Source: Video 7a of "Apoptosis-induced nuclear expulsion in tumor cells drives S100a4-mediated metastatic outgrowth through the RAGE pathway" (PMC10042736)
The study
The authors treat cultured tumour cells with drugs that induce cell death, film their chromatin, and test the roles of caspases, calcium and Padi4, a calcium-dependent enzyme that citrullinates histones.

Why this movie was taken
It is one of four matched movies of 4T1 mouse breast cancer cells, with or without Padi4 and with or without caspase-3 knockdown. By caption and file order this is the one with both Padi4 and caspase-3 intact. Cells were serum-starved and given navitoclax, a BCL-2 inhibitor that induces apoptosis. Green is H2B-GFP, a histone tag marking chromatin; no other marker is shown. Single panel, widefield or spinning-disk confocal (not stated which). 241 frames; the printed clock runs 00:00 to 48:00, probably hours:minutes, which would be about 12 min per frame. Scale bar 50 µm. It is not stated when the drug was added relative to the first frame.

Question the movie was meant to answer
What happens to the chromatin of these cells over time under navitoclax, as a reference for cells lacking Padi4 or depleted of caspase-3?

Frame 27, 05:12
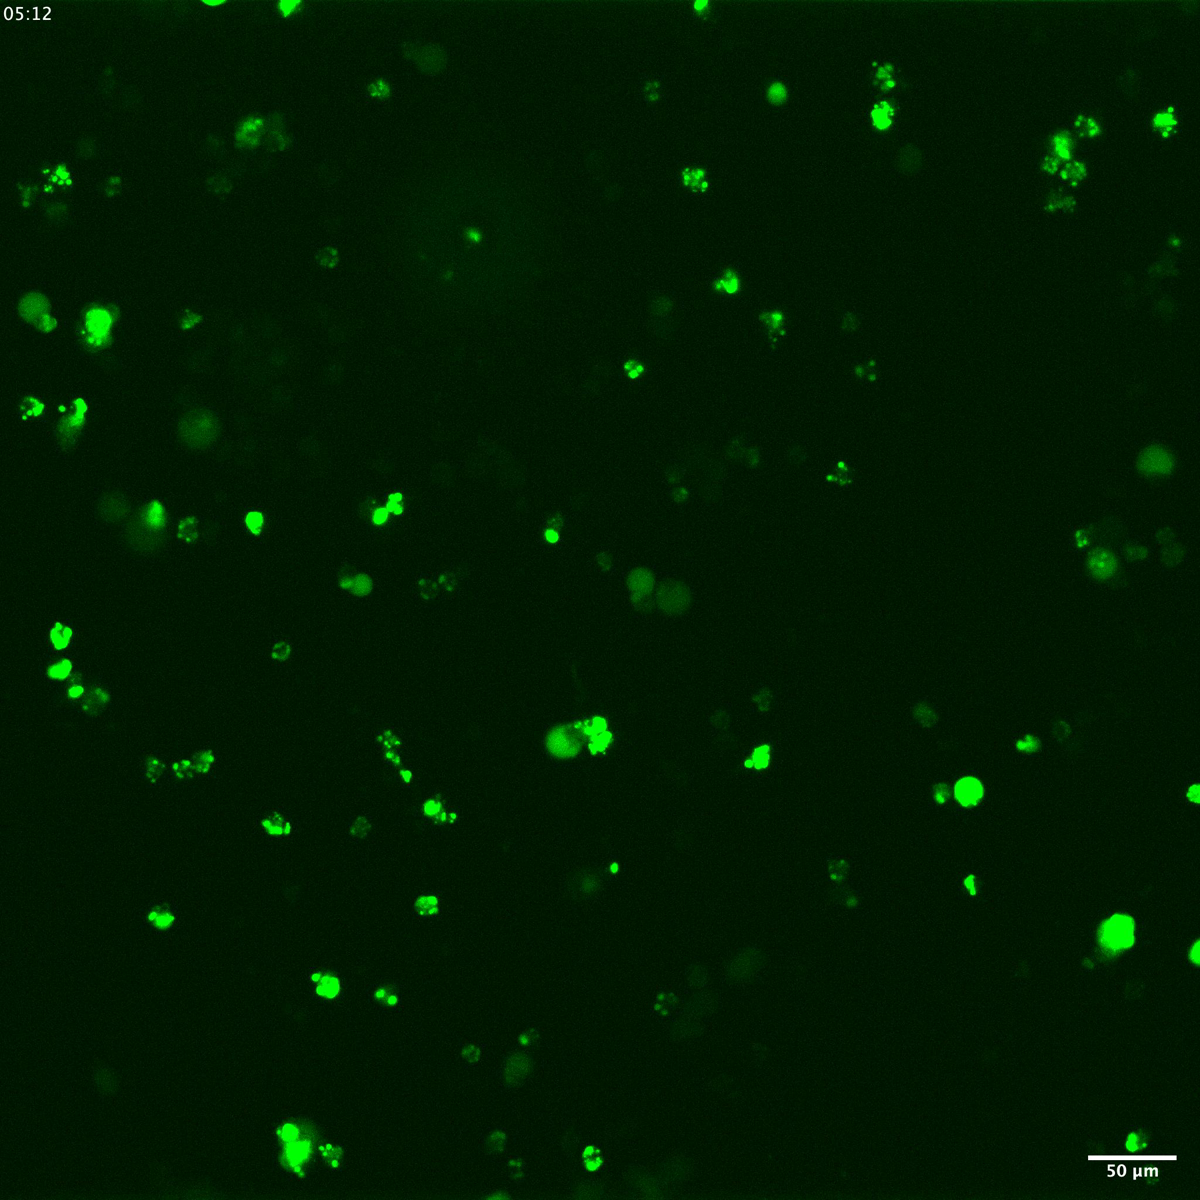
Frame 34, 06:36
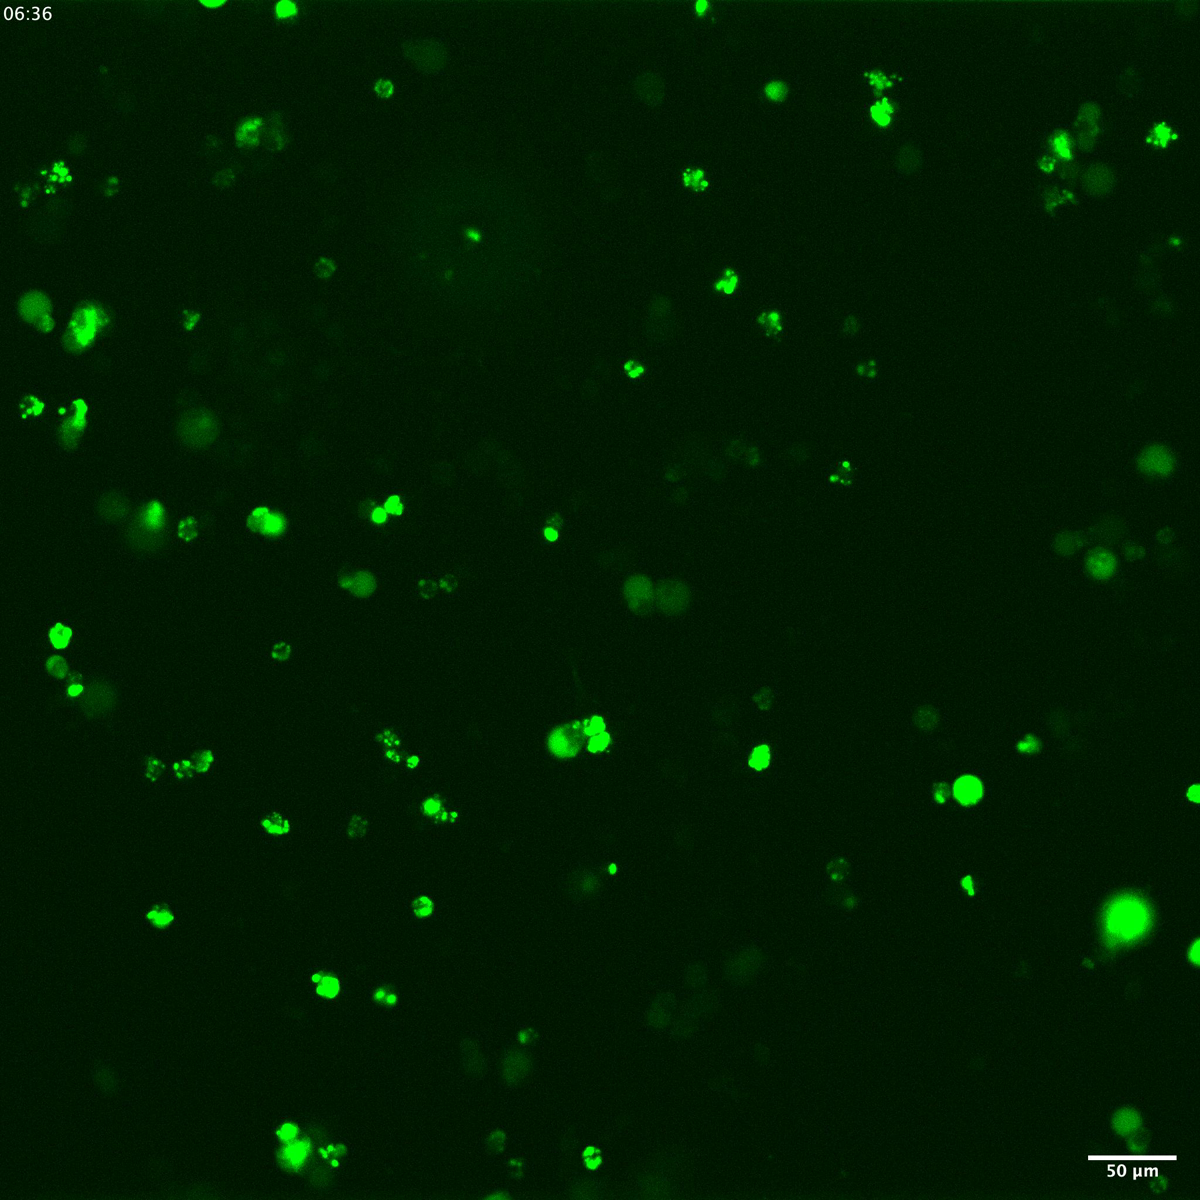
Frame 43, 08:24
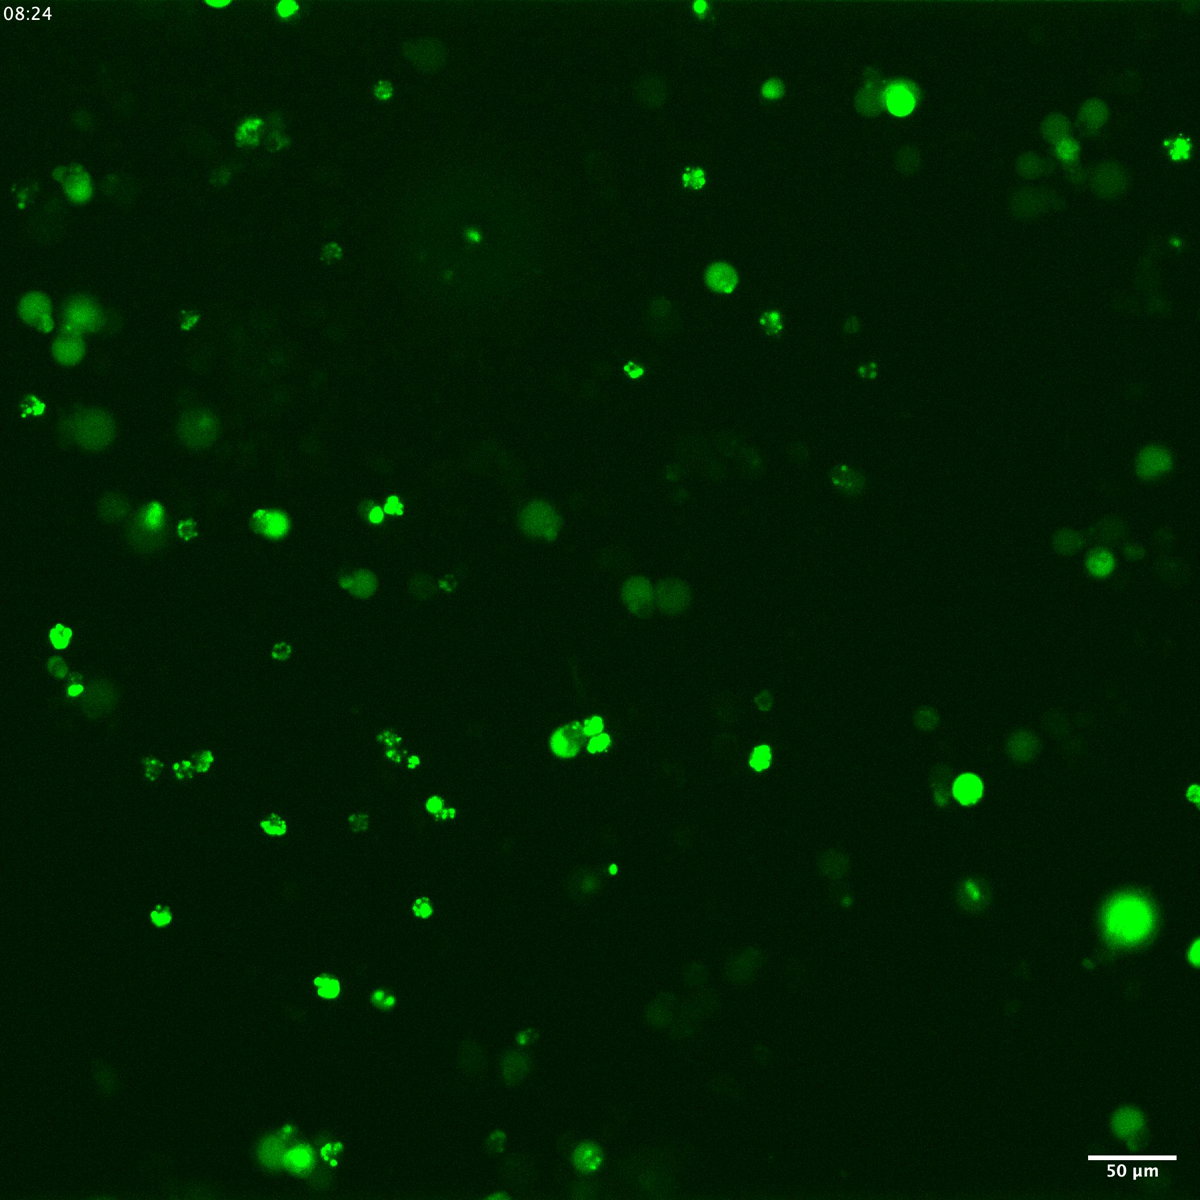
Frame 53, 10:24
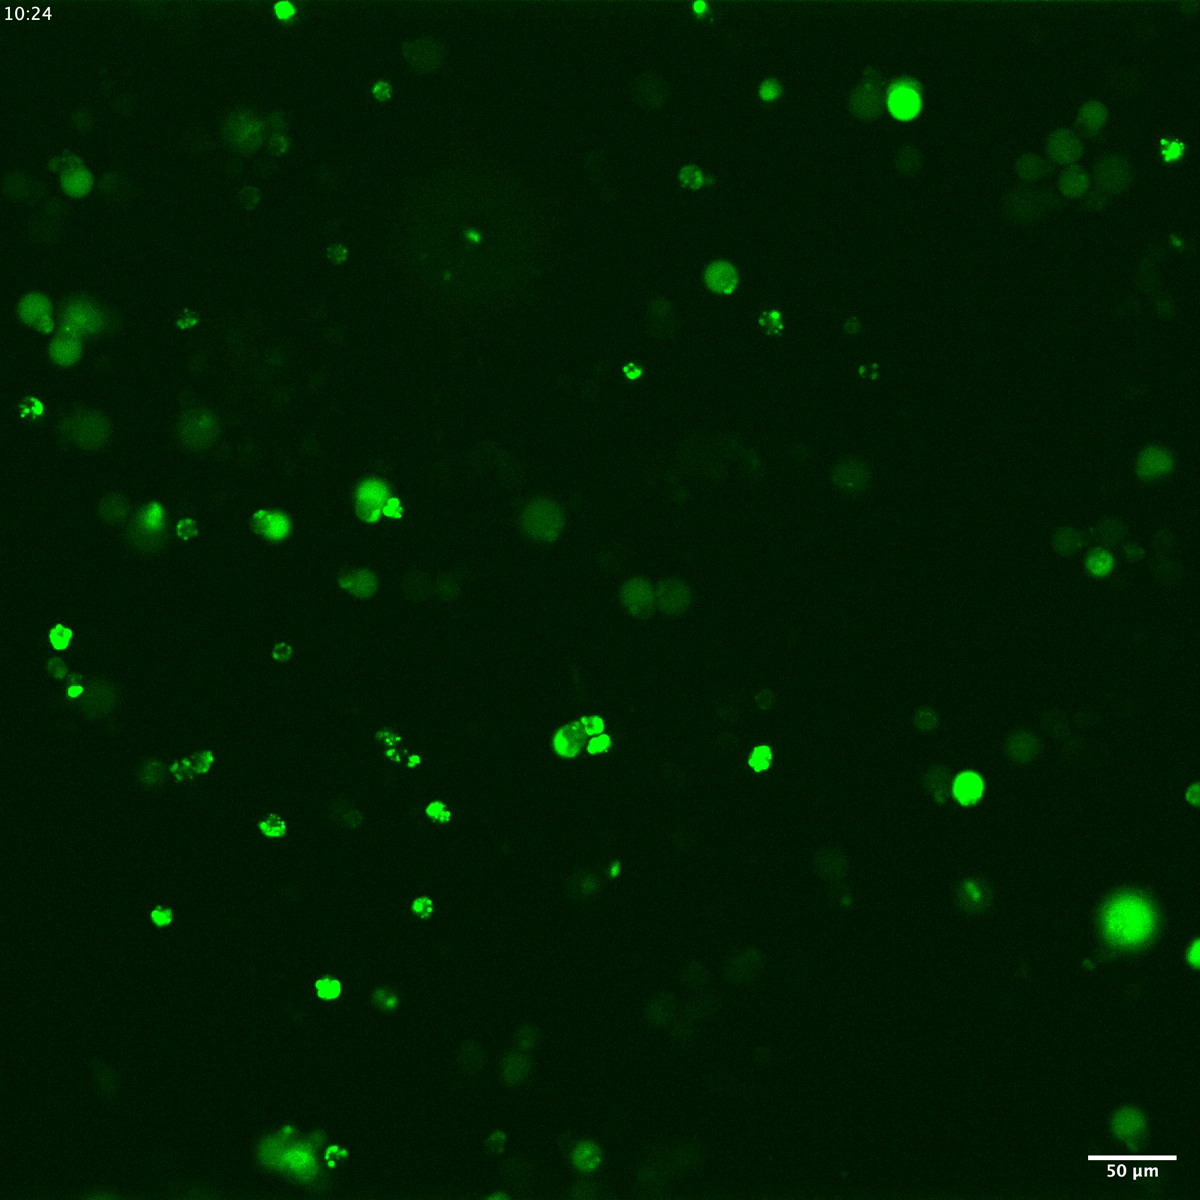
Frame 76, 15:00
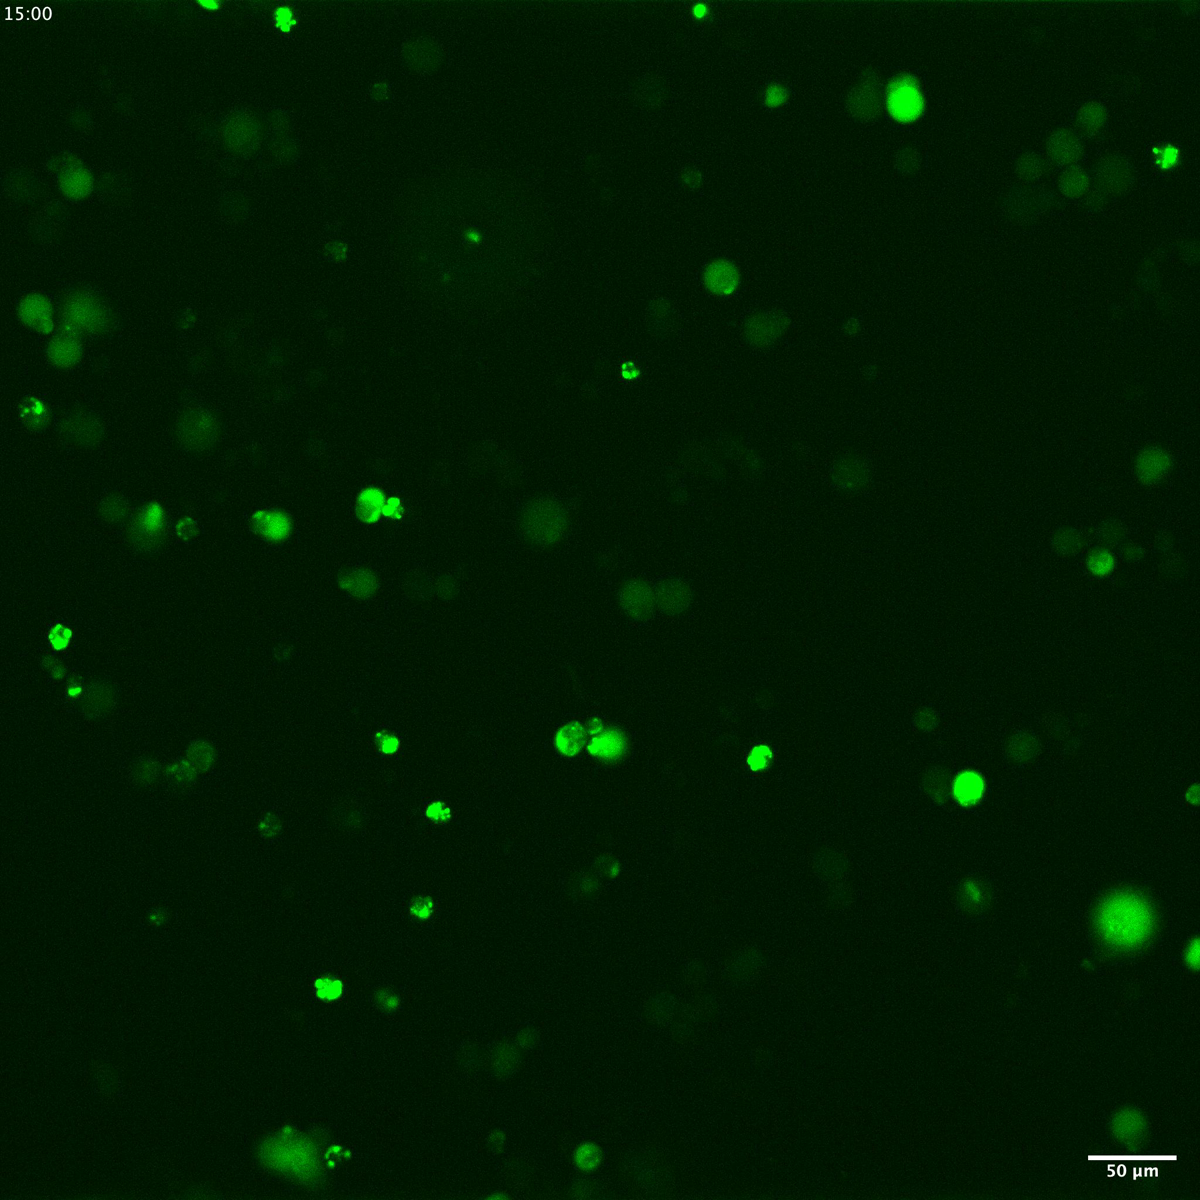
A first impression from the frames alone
One cell appears to abort chromatin expulsion, recompact, then open about 15 hours later. Seen: the cell fragments by 01:36 and by about 03:48-04:00 a dim ball sits at the tip of a column of beads. By 05:12 the ball is gone and a bright compact bead sits there. The cell stays beaded or compact until about 19:12, then by 20:12-20:24 becomes specks in a broad haze, which later tightens into an even sphere by about 37:00. The notes describe these steps separately; joined, they make one two-attempt history. Known: histone citrullination has no well-established fast reversal. Inference: the first opening was probably osmotic or a chromatin-filled bleb that deflated, and lasting opening needs a second event such as membrane failure. Two overlapping cells or axial motion remain possible.

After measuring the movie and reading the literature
Dying cell's chromatin ball deflates, later opens lastingly
In one dying cancer cell a pale ball of DNA-packaging material swelled out and shrank back to a tight bead within about an hour, and only some 15 hours later did the cell's chromatin open lastingly; what caused either step was not tested.

The cause of this event could not be tested: the movie has no membrane marker, depth or calcium signal. What can be tested, the sequence itself, holds in one cell.

Under navitoclax, this H2B-GFP 4T1 cell fragments, and from about 03:12 to 03:48 a pale patch of chromatin grows from the lower end of its beads. By 04:00 it is a smooth-edged ball about 14 um across; by 05:00 it is a tight, saturated bead at the same tip. The first reader missed a middle chapter: at 13:36-14:24 the separated pieces draw together under another soft glow and become one compact mass. Lasting opening starts at about 19:12-20:24, as a broad haze. Its later tightening runs beside a slow field-wide brightness change, so it may be partly focus or illumination.

I favour a chromatin-filled bleb that deflated, followed much later by a separate lytic step (inference, about 60%). Navitoclax movie 8a, with brightfield, gives two analogues: one dying cell inflates clear blebs with smeared chromatin and then becomes compact; another holds chromatin in blebs and later rounds into one sphere. Nothing shows that the target's chromatin left the cell at 04:00, so "aborted expulsion" goes too far. Osmosis and contraction cannot be told apart.

Several measurements speak against a simple reading. Summed green rose about 23% as the ball appeared and then fell about 28%, and rose again at the late opening. Brightness rose between frames 21 and 22 at almost constant size, and edges were soft just before and after. Clipping explains some of this, movement through focus probably some. But a defocused 7 um bead should not give the sharp edge at 04:00, and the field shows no focus jump. Two cells are unlikely but not excluded.

The event is rare: 1 clear retracting ball among 66 patch detections, all viewed. None was clear among the 18 candidates viewed without Padi4 or the 18 with caspase-3 knockdown, which says nothing about either gene.

The paper plots condensation and one decondensation (Fig. 1f) and scores the largest rise in size; I found no retraction in what I read, but the supplement PDFs stayed unopened. In neutrophils swelling is called a point of no return. One cell cannot overturn that, and reversible blebbing is familiar. Frame 1 copies frame 241. A membrane dye with z-stacks would decide.

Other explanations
(1) Axial motion or defocus of a compact fragment as the main cause: about 23%. For: between frames 21 and 22 fitted brightness rises 77 to 132 at nearly unchanged radius and summed green rises, so some chromatin probably entered the focal plane; edges are soft at frame 20 (sigma 3.4) and 23-24 (3.7, 4.3). Against: at frames 21-22 a ball about 14 um wide has a sharp edge, which blur of a 7 um bead should not give; no field-wide focus jump, though that does not exclude local motion. (2) A true Padi4-driven expulsion that reversed: about 9%. For: Padi4 is intact, and no clear case was seen among the 18 candidates viewed without Padi4. Against: nothing shows that chromatin left the cell, and 0 of 18 beside 1 of 66 is no evidence of a difference. (3) Two touching cells: about 8%. For: bilobed at frames 2-4, and area and green are in the upper quarter or so (72nd and 75th percentile of 69 objects). Against: those values are still ordinary, and it becomes one smooth nucleus by frame 6. (4) Spliced frames in this interval: change is continuous; only frame 1 is wrapped.

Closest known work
Nearest paper opened: PMC10042736 (source, passages and figures): same cells and death programme, condensation then one decondensation; left as new is one cell with an opening that closes before a lasting one. PMC6138659 (Neubert 2018; opened in passages): neutrophil chromatin swelling is described as passive and unstoppable once begun, a point of no return; same theme, different cell type and trigger, no retraction in the passages read. Only titles and abstract openings seen, not opened: PMC10329692 (stressed neuronal cells recover from blebbing and nuclear condensation), PMC12401683 (NINJ1 and rupture of apoptotic bodies), PMC12317086 (proteomics of expelled chromatin).

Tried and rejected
An area-by-moment screen missed the target and was discarded. A dim-uniform-patch screen caught the target's three soft phases (frames 19-24, 68-70, 101-240) and was used: 66 transient patches in 7a, 23 in 7c (first 175 frames only, before defocus), 52 in 7b. Its brightness threshold was the same in all movies although display scaling may differ, so rates cannot be compared. All 66 in 7a were viewed: most were one-way openings that faded, steady hazes, or beaded nuclei; one clear retracting ball (target) and one weaker early candidate (x 1029, y 742), not followed up. The best 7c candidate (937, 92) was a nucleus rounding before fragmentation. In 8a the green-minus-red subtraction was dominated by brightfield texture, so its 254 hits are not a count. Two runs lacked a library, one ran out of memory. The first close-up crop was misplaced and showed other cells.

